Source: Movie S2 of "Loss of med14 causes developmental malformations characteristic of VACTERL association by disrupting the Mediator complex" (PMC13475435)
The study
The authors use CRISPR/Cas9 to make a zebrafish line with a 17-bp deletion in med14 (med14Δ17), which introduces a premature stop codon, and examine how several organs form and function in homozygous embryos compared with wild type.

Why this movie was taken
It is part of a rhodamine dextran excretion assay used to assess the cloaca, where the gut opens to the outside. By its caption, the embryo is a med14Δ17 mutant; a companion movie shows wild type. The genotype is not printed in the frames. Fluorescent rhodamine dextran (red) was injected into the anterior gut at around 112 hours post fertilisation, and live imaging was done about 8 h later, at about 5 days. Single panel: red fluorescence over a grey transmitted-light view of part of the body. The dextran is a tracer for gut contents. The frame interval is not given, no clock is printed, and the scale bar at lower right has no stated length.

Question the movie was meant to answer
How does the dextran in the gut behave over the recording, and does any of it leave the body through the cloaca?

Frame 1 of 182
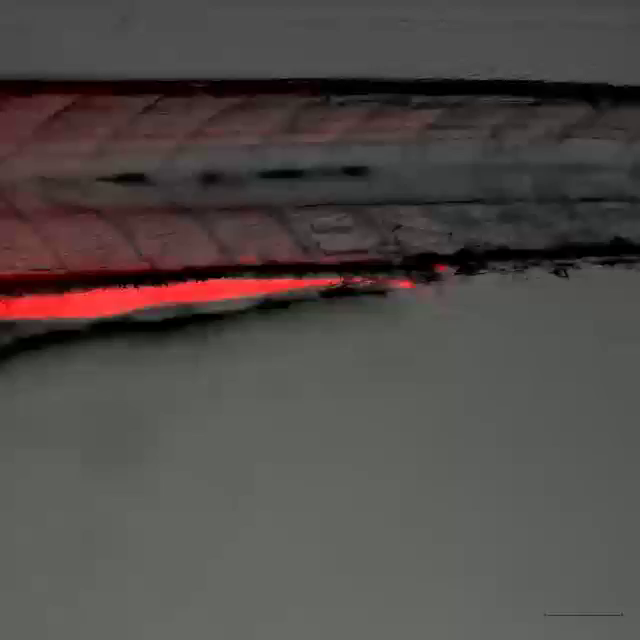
The hindgut of this roughly 5-day larva, a med14Δ17 mutant by the caption, is loaded with tracer to expel: rhodamine dextran injected upstream about 8 h earlier now fills the lumen as a continuous column beneath the myotomes and notochord, tapering toward the vent. Tracer has therefore travelled down the intestine, so the lumen is open at least this far, though one frame cannot say whether muscle contraction or injection pressure carried it.

In zebrafish larvae generally, smooth muscle around the gut, coordinated by enteric neurons, produces propagating contractions, and the hindgut empties through an opening at the cloacal region that the pronephric ducts share by about 5 days (PMC7426641). The dextran is a large, poorly absorbed sugar, so its movement reports transport and its release reports a patent exit. The assay asks whether loss of normal Med14, a transcriptional coactivator subunit, compromises that exit.

Near the vent the column narrows and breaks into small patches, with a separate bright spot just behind, perhaps tracer in the terminal canal or the pronephric outlet. A very faint haze lies ventral to it, which could be escaped dextran or only fin-fold signal. No distinct plume is visible outside. The weak glow over the anterior myotomes is probably not scatter from the gut alone, since the wild-type companion has a wider, saturated column and almost no glow over its dorsal myotomes; tracer that leaked into tissue, or a brighter display of background, could explain it.

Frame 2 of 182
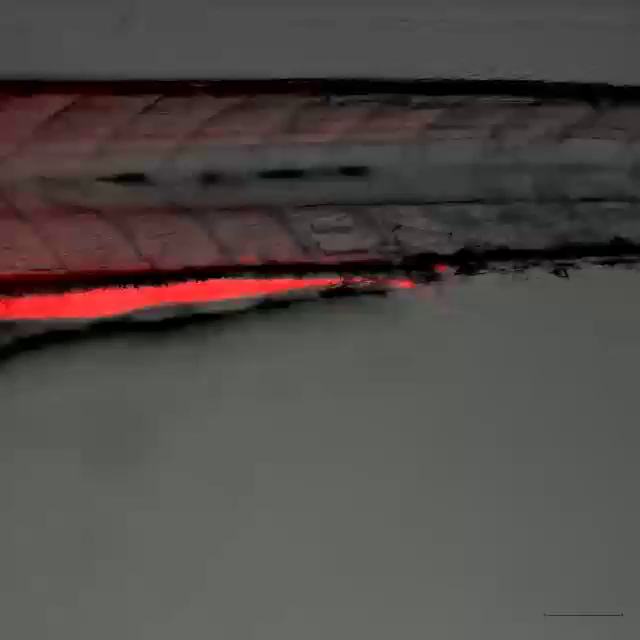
The hindgut holds its load without visibly moving it over this single frame step. The dextran column keeps the same width and taper beneath the myotomes, the patches near the vent stay in place, and the separate spot behind them neither grows nor joins the column. No contraction ring indents the lumen. Because the frame interval is unknown, this could simply be a pause between contractions, so it says nothing yet about whether the mutant's gut muscle or its exit is impaired.

The faint haze ventral to the vent shifts slightly in shape, but by no more than compression flicker, so it is not evidence of release. Its persistence still leaves open a little dextran that had already leaked out, or weak fin-fold signal.

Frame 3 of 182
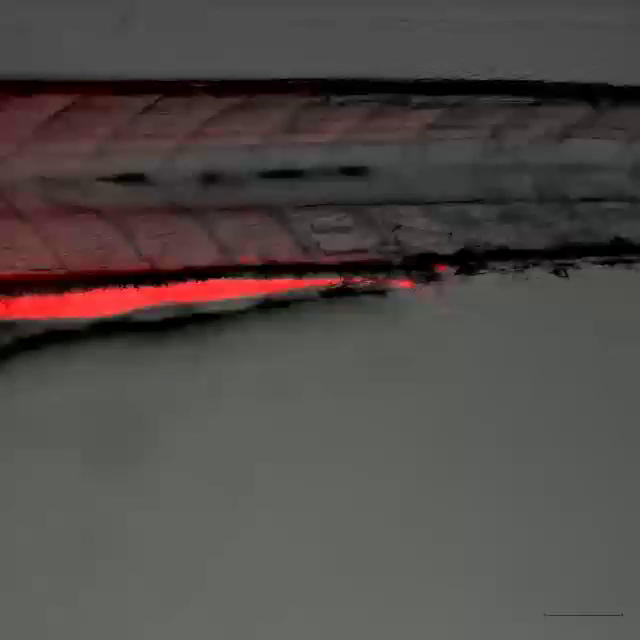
The hindgut is still at rest, holding its dextran without shifting it toward the vent. The gut wall keeps the same outline along the filled stretch, with no constriction or bulge travelling through it, and the patches at the narrow end and the spot behind them stay where they were. Differences along the column's lower edge are no larger than compression flicker.

The lumen is so uniformly bright, probably saturated, that fluid sliding or mixing inside it would be hard to see. What this step rules out is a visible change in gut calibre, not all internal flow. A resting gut muscle between contractions would look like this, and so would weak motility or a closed exit, so these frames cannot separate them. The faint haze below the vent does not spread, so there is no sign of new dextran leaving the body.

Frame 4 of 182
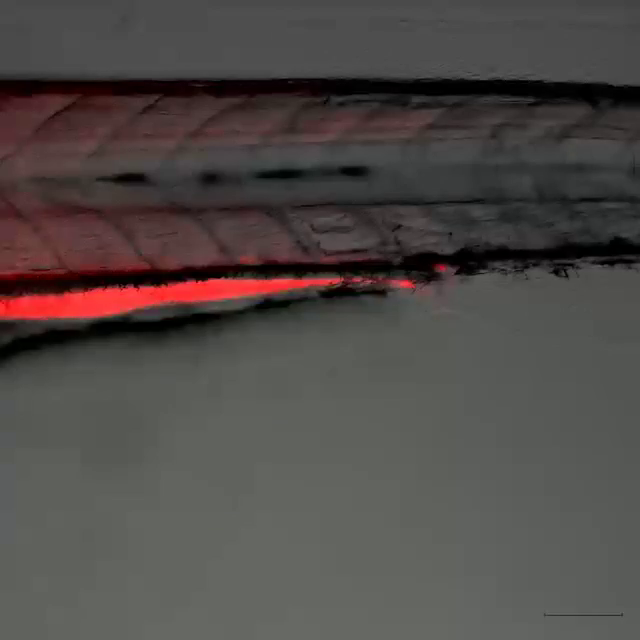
The hindgut remains quiescent, and no dextran moves toward or out of the vent over this step. The filled lumen keeps its calibre and taper, and both the patches at its narrow end and the spot behind them hold position. The myotomes stay still too, so neither a gut contraction nor a body twitch is pushing on the contents.

The haze below the vent looks a little crisper here, as a faint band running ventrally from near the separate spot to a thin edge. Pigment and muscle texture sharpen in the same frame, so this is probably recompression rather than new tracer. Its shape fits a fixed structure, perhaps the fin fold or the terminal canal crossing it, somewhat better than a drifting cloud of released dextran. Weak signal there could still be tracer lining that structure, so whether the exit is open remains unresolved.

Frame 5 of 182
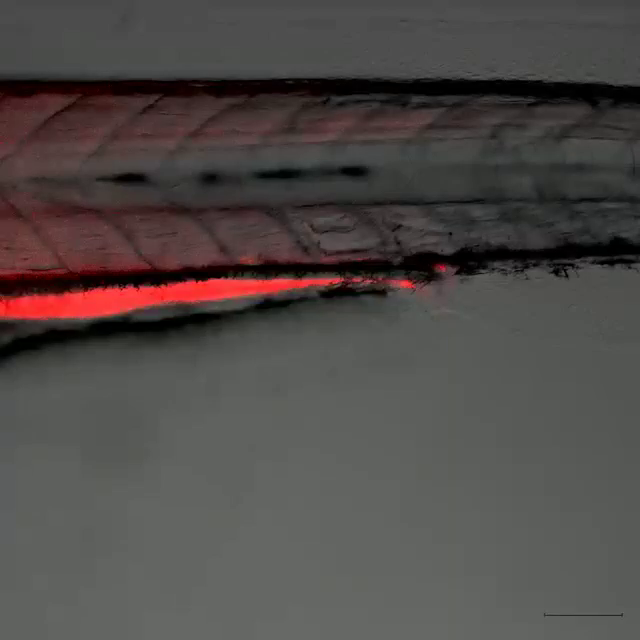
The hindgut stays at rest, and its dextran neither advances nor leaves the body over this step. Along the filled stretch the lumen keeps its calibre and taper, with no ring of contraction, and the patches at the narrow end and the spot behind them stay in place. The myotomes are equally still; their glow only turns grainier, as image noise would make it, so there is no sign of dextran spreading into the muscle.

The faint band below the vent keeps its position and its thin ventral edge while the rendering around it changes. That adds modest support for a fixed structure, probably the fin fold or terminal canal, over free dextran, which should drift or dilute once in the water unless the medium is a gel or the frames are closely spaced. A quiet gut gives the exit no visible test, so its patency is still unresolved.

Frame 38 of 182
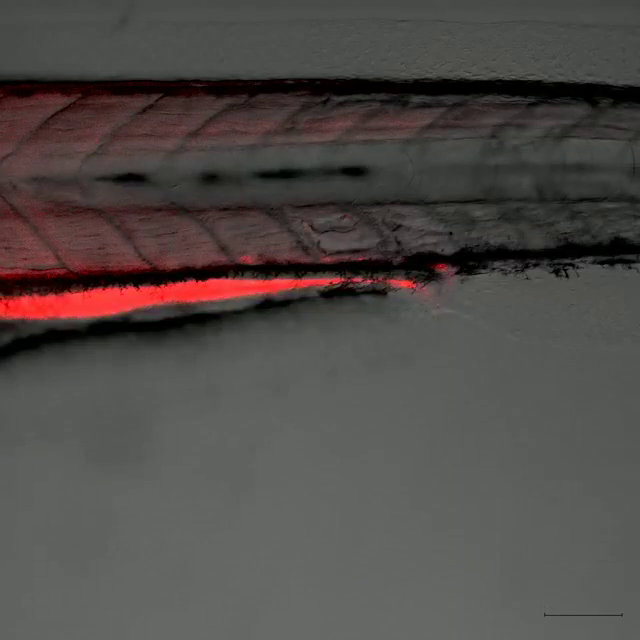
The hindgut has neither emptied nor visibly filled over these 33 frames. The dextran column keeps its calibre, taper and end point, and no contraction ring or bulge distorts its wall in any frame of the interval. This longer hold shows no net expulsion and no resolvable gut-wall beat, although contractions briefer than the frame interval could be missed and saturation could hide a modest loss of dextran or mixing inside the lumen.

At the vent, the faint band now resolves into two thin strands, one from the end of the column and one from the separate spot, which converge ventrally where the fin-fold edge continues tailward. This supports a fixed structure over a drifting cloud. The strands are probably the terminal gut canal and the pronephric outlet or its wall, weakly lined by tracer. The gut strand's signal rises by about a third, but motionless fin-fold and muscle texture gains contrast in the same frames, so improving image rendering can explain it and new flow is not shown. No dextran plume appears in the medium, but without a visible propulsive event, a closed exit cannot be distinguished from weak motility.

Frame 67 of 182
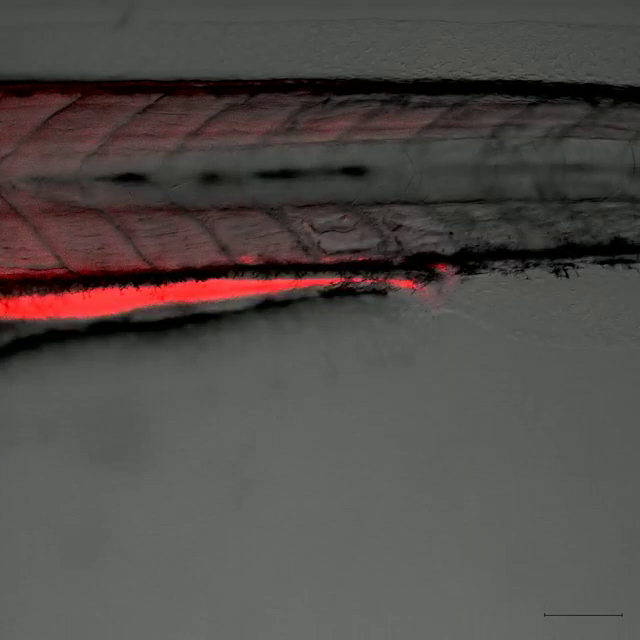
The hindgut still retains its dextran, with no net emptying over these 29 frames. The filled lumen keeps its calibre, taper and end point, no contraction ring appears in the latest frames, and the myotomes have not shifted.

The only candidate change is in the terminal tract. The strand leading from the end of the column carries slightly more tracer signal partway toward the ventral convergence, and the spot behind it has gone from a compact oval to an irregular patch whose signal trails ventrally. This could be a little dextran seeping into the terminal canal, or the walls there shifting beneath the pigment cells. The difference is small enough that focus or compression could contribute, so it is weak evidence for flow.

The strands keep their paths and no plume spreads beyond the fin-fold edge, which again favours tracer in or on fixed tissue. Release through the cloaca therefore remains unseen, and a closed exit still cannot be told from too little propulsion.

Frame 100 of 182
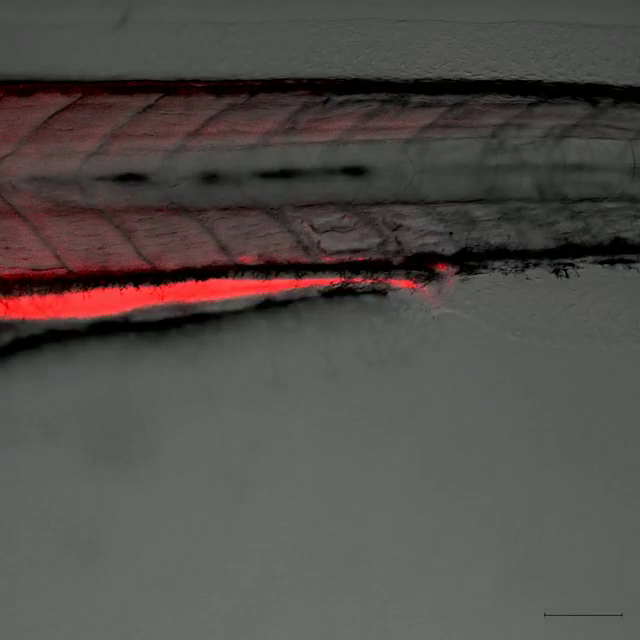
The hindgut is still storing its dextran rather than expelling it: over these 33 frames the filled lumen keeps its calibre, taper and end point. No constriction crosses its wall in any frame, and the myotomes stay in register.

The terminal tract keeps the extra signal that appeared by frame 67. The strand from the column's end brightens by roughly another tenth along the same path to the same ventral meeting point, the second strand holds its level, and the spot behind the column also gains about a tenth. No brighter front moves toward the outside. Slow seepage into a narrow canal would look like this, but the motionless fin-fold edge is still gaining contrast at a similar pace, so improving image rendering is at least as likely.

Contents under sustained pressure behind a freely open outlet would be expected to creep outward, so the static column suggests little driving pressure, an outlet that is closed or narrow, or both. A tonically contracted but normal sphincter region could also look like this. No dextran is seen spreading beyond the fin-fold edge.

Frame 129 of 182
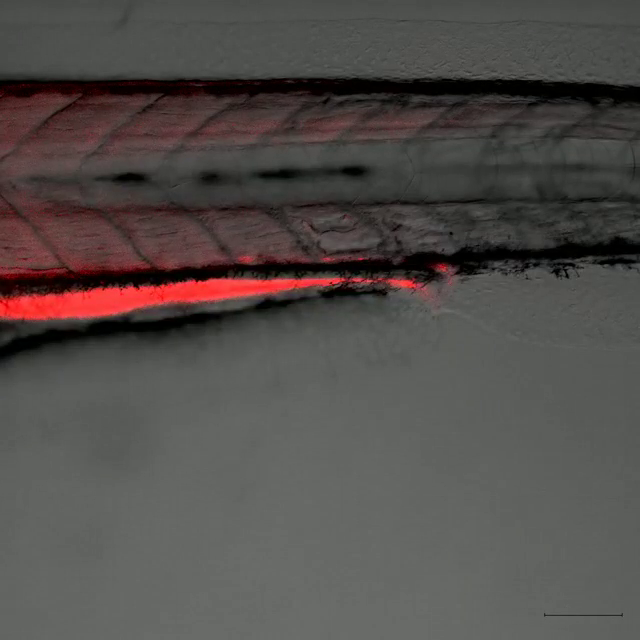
The hindgut still holds its dextran, with no net emptying over another 29 frames. The lumen keeps its calibre, taper and end point, and no contraction ring crosses its wall in any frame.

In the terminal tract, the signal from the column's end toward the ventral meeting point looks slightly fuller and smoother, but its total is almost level with frame 100 apart from a brief bump near frame 115. The gain made earlier is therefore kept rather than lost or much extended. It does not build into a front at the fin-fold edge, and no plume appears beyond it.

The myotomes remain in register, so the trunk muscle is not squeezing the gut. Anaesthesia, common for such imaging, would explain the still trunk but is a weaker explanation for a still gut: in other work, larvae anaesthetised with tricaine still showed peristaltic waves and expelled a bolus once agarose was cleared from the anus (PMC8821699). Gel covering the vent, if used here, could itself hold contents back, so a wild type imaged identically is the necessary comparison.

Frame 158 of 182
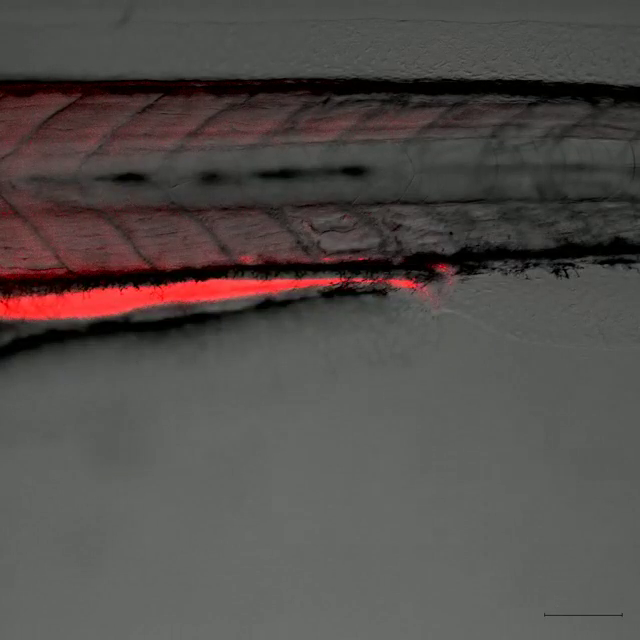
The hindgut goes on retaining its dextran, with no net emptying or refilling over these 29 frames. The lumen keeps its calibre, taper and end point, the gut wall shows no travelling constriction, and the myotomes stay in register. The signal in the terminal strand has not thinned: it is slightly higher than at frame 129 and more sharply drawn, still without a front advancing to the outside, and no plume appears beyond the fin-fold edge.

The small bright patches beneath the ventral myotomes also persist, roughly in line with the separate spot behind the gut. That alignment fits the pronephric duct, which runs dorsal to the hindgut, and the duct may hold a little dextran that leaked into the circulation and was filtered. Other readings are as good: the wild-type companion has bright patches on the pigment stripe in the same place, so pigment-cell or tissue signal is possible. The wild type also has a thin branch dorsal to its gut outlet that fills each time the gut expels, so gut dextran can enter a side canal there from the shared outlet. The spot is therefore not clear evidence of either urine or defecation.

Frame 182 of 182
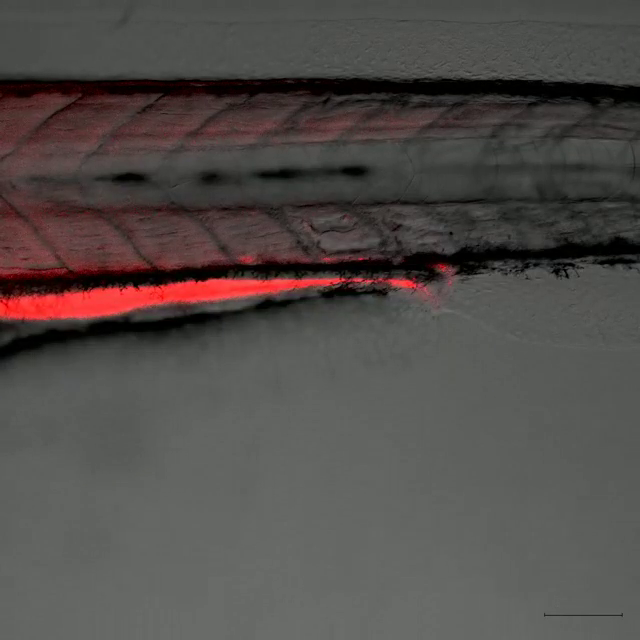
The hindgut ends the recording still loaded with dextran. Over these last 24 frames the lumen keeps its calibre, taper and end point, no contraction ring crosses its wall, and no plume appears beyond the fin-fold edge. The terminal strand gains slightly again and is now about twice as strong as at frame 5, but the motionless fin-fold edge also sharpened through the recording, so this is not secure evidence of flow.

Across all frames, then, this larva shows neither propulsion nor release, about 8 h after injection. That fits a cloaca that is closed or too narrow in the mutant, perhaps because its terminal canal needs Med14-dependent gene expression to form or open, but the movie does not test that mechanism. Weak gut motility or sphincter tone would also leave the column static, and the still gut wall is itself notable, because blocking the anus of otherwise normal larvae provokes repeated strong gut-muscle activity (PMC8821699).

Faint signal continues along both strands to their ventral meeting point, so if it is tracer in the lumens, a little may have reached the outlet before or during filming, and complete blockage is not proven. The wild-type companion repeatedly beats and expels dextran, which strengthens the case for an exit or motility defect.

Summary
In zebrafish larvae generally, gut smooth muscle, coordinated by enteric neurons, pushes contents along the intestine and out at the cloacal region. Here the hindgut of a larva, med14Δ17 by the caption, already holds rhodamine dextran at frame 1, so tracer had reached the distal gut by about 8 h after injection. From frame 1 to 182 (no clock or interval) the column keeps its calibre, taper and end point in every frame, with no contraction ring, passing bolus or twitch.

Two faint strands near the vent, probably the terminal gut canal and the urinary outlet, are resolved by about frame 20 and converge at the fin-fold edge. Signal along the gut strand roughly doubles between frames 5 and 182, without a moving front. Motionless fin-fold and muscle texture gains contrast over the same frames, so improving image rendering can explain much or all of it; slow seepage is not excluded.

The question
The dextran stays in the hindgut, and none is seen leaving the body: no frame shows propulsion or a plume. The wild-type companion, measured the same way, shows repeated waves in the gut wall and about six bursts of dextran beyond the outlet. The mutant larva expressing GFP and the one expressing hMED14-I550V also retain their tracer, whereas the one expressing WT hMED14 expels it. Retention here is therefore unlikely to be a limit of the assay and fits a loss of Med14 function, though each condition is one larva. Saturation could hide small losses, and tracer in the strand leaves room for a trickle.

Whether the outlet or the muscle fails is less clear. In larvae whose anus was blocked by gel, the gut contracted strongly and repeatedly (PMC8821699), and slc20a1a morphants with a closed cloaca kept peristalsis and dilated the distal gut (PMC7426641). This gut neither beats nor looks dilated, so weak motility probably contributes, alone or with a closed or narrow exit. Sphincter tone or mounting gel over the vent remain possible.

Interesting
The terminal strand gains signal while the main column stays put. Dextran seeping into a narrow but continuous canal would argue against complete blockage. Confidence is low because of the rendering. Uncompressed intensity traces, unsaturated exposure and confocal sections with lumen markers would test it.

A separate spot lies behind the hindgut with a strand descending from it. In wild type a thin branch dorsal to the outlet fills in step with each expulsion, so gut dextran can enter a side canal from the shared outlet, without filtration by the kidney. Earlier reflux could have filled the mutant's spot, which would mean its two tracts once connected; filtered tracer or pigment-cell signal are alternatives. Confidence is low. A pronephric reporter and intravascular injection would help.

The ventral myotomes just above the distal hindgut contain a pale, sharply outlined patch that interrupts fibre texture throughout. It could be local muscle damage or a fibre defect, or simply overlying skin or mounting injury. Confidence is low. Phalloidin staining and birefringence imaging in several mutants and siblings would show whether it recurs.

